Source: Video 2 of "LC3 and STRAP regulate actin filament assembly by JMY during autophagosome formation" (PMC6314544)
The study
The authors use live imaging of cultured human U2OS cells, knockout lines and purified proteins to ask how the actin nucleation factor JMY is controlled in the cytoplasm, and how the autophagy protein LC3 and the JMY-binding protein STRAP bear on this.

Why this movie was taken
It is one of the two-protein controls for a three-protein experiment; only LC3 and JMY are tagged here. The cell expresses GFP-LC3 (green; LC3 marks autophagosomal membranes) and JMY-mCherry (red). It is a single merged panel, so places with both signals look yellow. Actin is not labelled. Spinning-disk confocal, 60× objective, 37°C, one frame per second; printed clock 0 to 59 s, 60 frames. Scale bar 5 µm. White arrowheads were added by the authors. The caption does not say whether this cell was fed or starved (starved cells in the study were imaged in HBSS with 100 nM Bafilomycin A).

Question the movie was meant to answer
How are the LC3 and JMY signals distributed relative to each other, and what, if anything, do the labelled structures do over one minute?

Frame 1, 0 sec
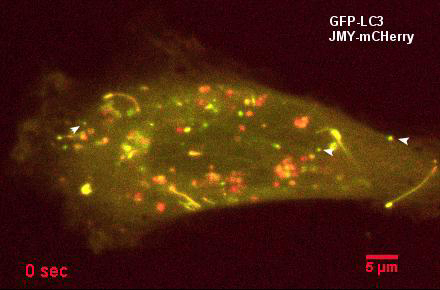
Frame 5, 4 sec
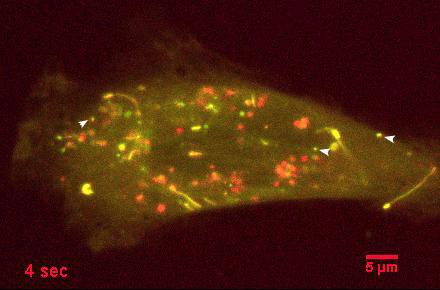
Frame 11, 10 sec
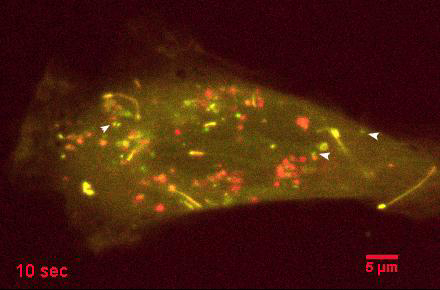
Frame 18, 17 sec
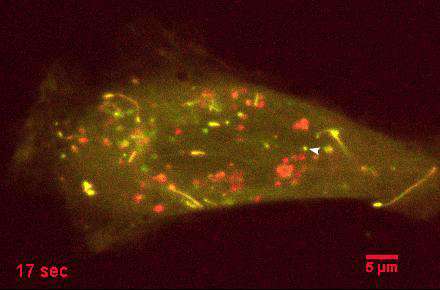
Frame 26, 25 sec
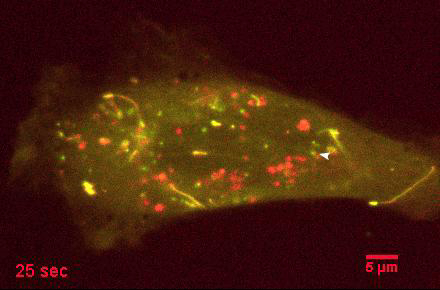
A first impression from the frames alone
A compact body opens into a curved rod whose two arms differ in LC3 and JMY content. Seen: a round body becomes lobed by about 10 s, compacts to a spindle by about 30 s and becomes a long bent rod by 45–59 s. In the late frames the outer, upper arm looks relatively LC3-rich, the opposite arm more JMY-weighted, and the middle has both. The summary records the shape change but not this sorting. Inference: the proteins may segregate along a tubulating membrane, or JMY filaments may grow from one side of an LC3 membrane. Unfolding or reorientation of an existing rod could explain the shape, but not easily the unequal ends.

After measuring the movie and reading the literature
LC3/JMY body grows two arms with unequal content
In one starved human cell, one bright clump carrying the autophagy protein LC3 and the actin regulator JMY uncurled and then, in the last 25 seconds, put out a thin arm on each side of a lasting core, one arm about 1.5 times richer in LC3 relative to JMY than the other.

Autophagic membranes in starved cells carry LC3, which recruits the actin nucleator JMY. I asked whether one bright body carrying both really becomes a rod with unequal arms. The claim rests on one event in one cell. Membrane identity, actin, microtubules and depth were not imaged, so cause is untested.

The shape change is clear and has two phases. In about 12 s a rounded body of 2.3 µm opens as a C and settles near 2.9 µm until about frame 35. Both ends then advance in opposite directions from a lasting core at a combined 0.098 µm/s, reaching 5.4 µm. From frame 41 to 60 signal moves from core to arms while the total rises only 14% (red) and 4% (green), which suggests redistribution, though the core is clipped.

The arms differ. In frames 46-60, when their ends are essentially unsaturated, green/red is 1.33±0.12 at the upper-left and 0.87±0.06 at the lower-right, in 15 of 15 frames. One control spoke against this being distinctive: all 8 of 8 automatically chosen objects were also greener at the upper end, though several were invalid or crowded. I therefore measured registration directly. In 1,951 punctum detections the channels are offset by only 0.05 px, correction leaves 1.32 against 0.87, and wide-band ratios give 1.36 against 0.86. The long right rod is greener at its lower end, the opposite direction. A shift artefact is thus unlikely, but uneven composition along rods is common in this cell. Both arms hold both proteins.

The interpretation is partly supported. A difference exists before the arms are long, so an already patchy body being stretched is the simplest reading. The end ratios do diverge with time, as sorting would predict, and early clipping prevents a decision. Two apposed bodies, hinted at by a cleft at frames 13-21, or an unequal coil turning into the plane, remain possible.

No repeat was seen in sampled frames of five other movies, only three of which carry both labels. The paper mentions occasional JMY/LC3 membrane tubules and prints this cell, starved, in Fig. S2A; Figs 1, 2 and S1 do not show the conversion. The nearest paper reports JMY-induced elongated autophagosomes; a related factor, WHAMM, starts autolysosome tubulation. What remains new is one real-time conversion with unequal arms.

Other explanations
1. Active LC3/JMY segregation during tubulation: about 15%. For: end ratios diverge over time. Against: imbalance seen before long arms; early values clipped. Untested.
2. Existing rod or coil uncurling or tilting into the plane: likely for the first 10-12 s; about 12% for the late phase. For: plateau length after C-shape. Against: steady two-way tip advance with persistent knob; does not itself make unequal ends, but a coil that already had unequal ends would fit. Needs volumes.
3. Two or more touching bodies of different content sliding apart or each elongating: about 12%. For: cleft at frames 13-21. Not excluded.
4. Colour difference from channel shift, compression or chromatic focus: about 6%. For: 8/8 automatic objects share the upper-end direction. Against: 1,951 detections give 0.05 px; wide-band ratios unchanged; the right rod runs the opposite way; similar widths.
5. JMY filaments growing from one side of an LC3 membrane: under 5%. Both arms carry both labels.

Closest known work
Nearest: PMC4532831 (Coutts and La Thangue 2015; opened). JMY expression induces elongated autophagosomes, LC3/actin structures can be filamentous, WH2-LC3 gives markedly elongated and JMYΔWH2 globular ones. Left as new: the real-time compact-to-two-armed change and unequal arms, in one event.
PMC6314544 (source; opened): same cell; LC3/JMY on tubules. No dynamics or polarity found.
PMC6697732 (opened): WHAMM, a JMY relative, starts autolysosome tubulation in starved cells, sitting on the body and at tubule bases. Differs: LAMP1 tubules, WHAMM sparse on tubules.
PMC5632962 (opened): LC3-labelled tubules that extend live, microtubule/kinesin dependent. Differs: infection, no JMY.
Five searches run; two more refused. Not an exhaustive search.

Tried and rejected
First crop mis-scaled. PCA end-quarter masks failed near frame 58, replaced in a check. Pixelwise colour maps rejected because of chroma blocks and saturation. Automatic rod comparison: 8/8 upper ends greener; my first draft wrongly said there was no single direction. I therefore ran the punctum-registration and band tests in a check. Band ratios for one lower-rod segment and two hook segments were negative (crowded background) and are not used. Whole-movie intensity rise (R 18.0k to 27.1k) not read as recruitment because early frames are clipped.

